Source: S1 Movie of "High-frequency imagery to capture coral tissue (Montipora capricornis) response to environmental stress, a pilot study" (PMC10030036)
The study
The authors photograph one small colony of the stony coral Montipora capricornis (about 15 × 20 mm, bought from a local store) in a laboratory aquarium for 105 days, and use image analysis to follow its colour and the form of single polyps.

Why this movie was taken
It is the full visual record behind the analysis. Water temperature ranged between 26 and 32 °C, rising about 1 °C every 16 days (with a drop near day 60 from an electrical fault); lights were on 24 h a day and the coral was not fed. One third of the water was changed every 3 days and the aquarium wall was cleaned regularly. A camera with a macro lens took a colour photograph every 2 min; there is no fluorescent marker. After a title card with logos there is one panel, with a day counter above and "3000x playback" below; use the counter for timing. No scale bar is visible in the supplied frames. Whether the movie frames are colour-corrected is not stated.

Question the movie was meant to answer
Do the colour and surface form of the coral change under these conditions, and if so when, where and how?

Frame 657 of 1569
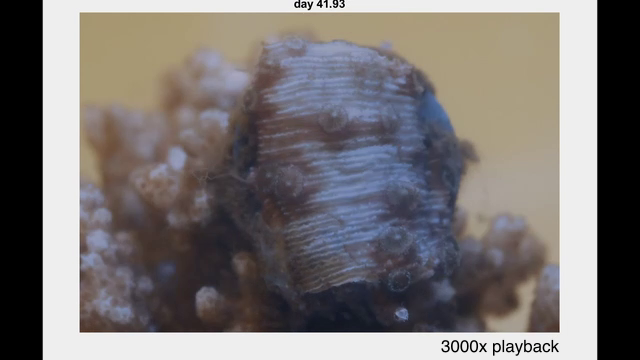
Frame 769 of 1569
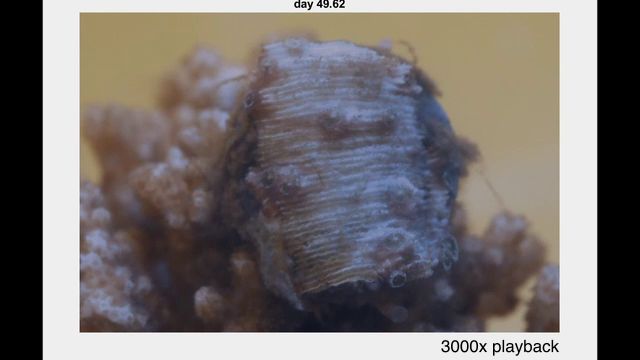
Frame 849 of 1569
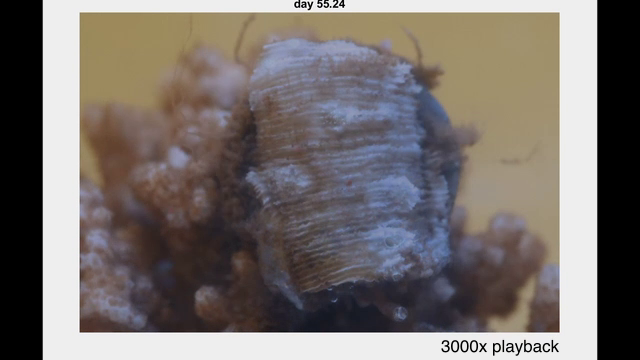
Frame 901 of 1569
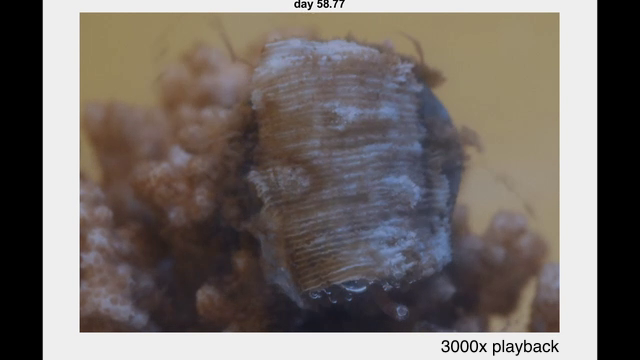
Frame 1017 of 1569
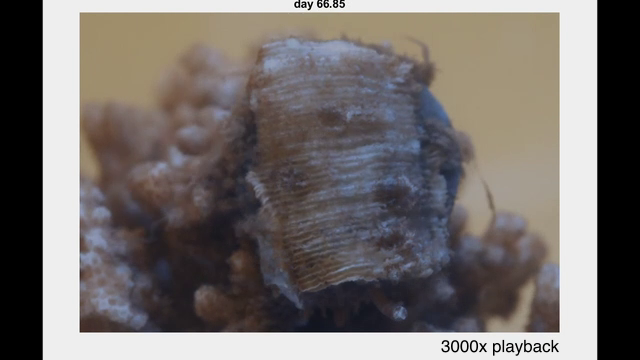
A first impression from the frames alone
Slow edge retreat gives way to near-simultaneous collapse of separated tissue islands. Seen: borders crept at about 0.2 mm a day for weeks (notes), yet between frames 769 and 807 most remaining red is lost at spatially separated sites, and by frame 849 almost none is left. Inference: fronts of unchanged speed would finish islands at times set by their size and distance, so a near-common time suggests a shared threshold (temperature, energy reserves, water quality) or a minimum island size. Cause is not resolvable with one colony.

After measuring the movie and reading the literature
Coral's last tissue islands fail one by one
After weeks of very slow edge retreat, the last patches of living tissue on one coral paled over about five days, and four of six patches then each lost part of their remaining dark cover in a sudden step of five hours or less, at four different times within 21 hours.

By day 44 this Montipora colony kept separate red islands around its polyps. The first reader saw slow retreat give way to near-simultaneous collapse. The change of pace is real, but the collapse was staggered, incomplete and of untested cause.

Against the original wording: edges moved about 0.003-0.03 mm/day on days 30-44, not 0.2; the lower edge kept half its red area to day 58, and the upper left faded gradually.

From about day 45 the islands paled over 4-5 days, with edges speeding up at three of them. In three of six, loss time bore no relation to distance from the border; two lost tissue from edge to centre. At 0.05 mm/day from day 44, the five islands with measured radii would have lasted to days 58-91, so constant slow retreat fails.

Four of six islands ended with a sharp step inside one stored interval of about 5 h: the low polyp at frame 784 (day 50.69), high band at 790 (51.12), polyp above the low one at 793 (51.33) and flank cluster at 796 (51.55). Brightness stayed high. Steps account for 29-40% of the brightening, so most loss was gradual. Three control sites did not step, and no step fell on a service. One brightening patch of similar size on day 11 is unexplained.

The best reading is a colony-wide decline followed by local breakdown. Plotted temperature is 31.7 C through the window, but it was read as high near day 42 without collapse, and readings are sparse. Starvation, light and microbes cannot be separated. Size does not order the steps, but four islands cannot exclude a minimum size. Loss of dark cover is seen; moment of death is not, since the low polyp's ring remained visible.

Does connected tissue fail together? Three of three sites in the high band, and three of three in the flank cluster, stepped together, while four image-separated patches used four intervals. But the band's polyps already look separate under a stricter cut, two band steps are weak, and only two patches hold several sites. It remains a lead.

The paper already reports slow loss, a critical stage from day 46, and falls in three polyp correlations near day 50, read as death. Infected Pocillopora shows connecting tissue lost first and isolated polyps failing in hours. What is added is the timing of four islands in one colony. The authors' 2-min photographs and more colonies could test it.

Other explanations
(a) Constant front plus small size. At measured day 30-44 speeds it fails. At the first reader's 0.2 mm/day it would predict days 49.7-50.8 for B, D and E (3 of 5, close to observed), 55.7 for C (observed 51.6) and 47.6 for A (half loss 51.5). Fronts also contribute in C and E. Alone 0.1. 
(b) Minimum island size. Step order is E (11.1 mm2), B (19.1), D (8.8), C (24.3): smallest third, largest last; n = 4 cannot exclude it. 0.15. 
(c) Servicing shock. Wall-cleaning jumps fall near days 45.9, 48.9 and 52.2; 0 of 4 steps coincide, delayed effects untested. Some sites do show smaller rises at the day-48.9 service. 0.05 as direct trigger. 
(d) Infection, lysis or other microbes passing between islands. Fits staggering; nothing visible or sampled. 0.2 as contributor. 
(e) Polyp contraction or posture. Brightness does not return, but the E ring is still visible after its step, so death is not shown. 0.15 for part of E. 
(f) Compression or lighting artefact. Steps follow island outlines at 4 different frames; 0 of 3 control sites step. 0.05.

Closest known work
Nearest paper opened: PMC9723675 (passages), live imaging of Pocillopora damicornis with Vibrio coralliilyticus: connecting tissue lost within about 3 h, separated polyps then mostly break down, some survive. Same: loss of connecting tissue first, then failure of isolated remnants in hours. Differs: added pathogen, hours in all. Left as new here: after weeks of slow retreat, 4 tissue islands step in 4 separate 5-h intervals within 21 h. 
PMC10030036 (source, opened): same colony and collapse window, no island timing. 
PMC3466290 (passages opened): Montipora white syndrome, chronic and acute loss; no island time series in those passages. 
PMC13600776 (passages opened): fate of live remnants after seastar feeding over 22 weeks, sometimes regrowing; different cause and time scale. 
PMC8032694 (abstract opening only): coral tissue motion. 
Eight searches found no report of stepwise loss by island, but they match only open papers' titles and abstracts.

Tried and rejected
Red/green index alone: confounded by brown algal film. Tissue-classifier areas: useful as maps, but jump with wall cleaning as the algal control does, so not used for exact timing. Area over perimeter as edge speed: noisy after day 44. Edge profiles: unreliable after day 48 because islands pale in place. Polyp motion as a death marker: declines without a sharp stop. Temperature change at the steps: no reading between about days 49 and 52. Simultaneous collapse of all islands: rejected, 4 different times and 2 islands without a clear step.

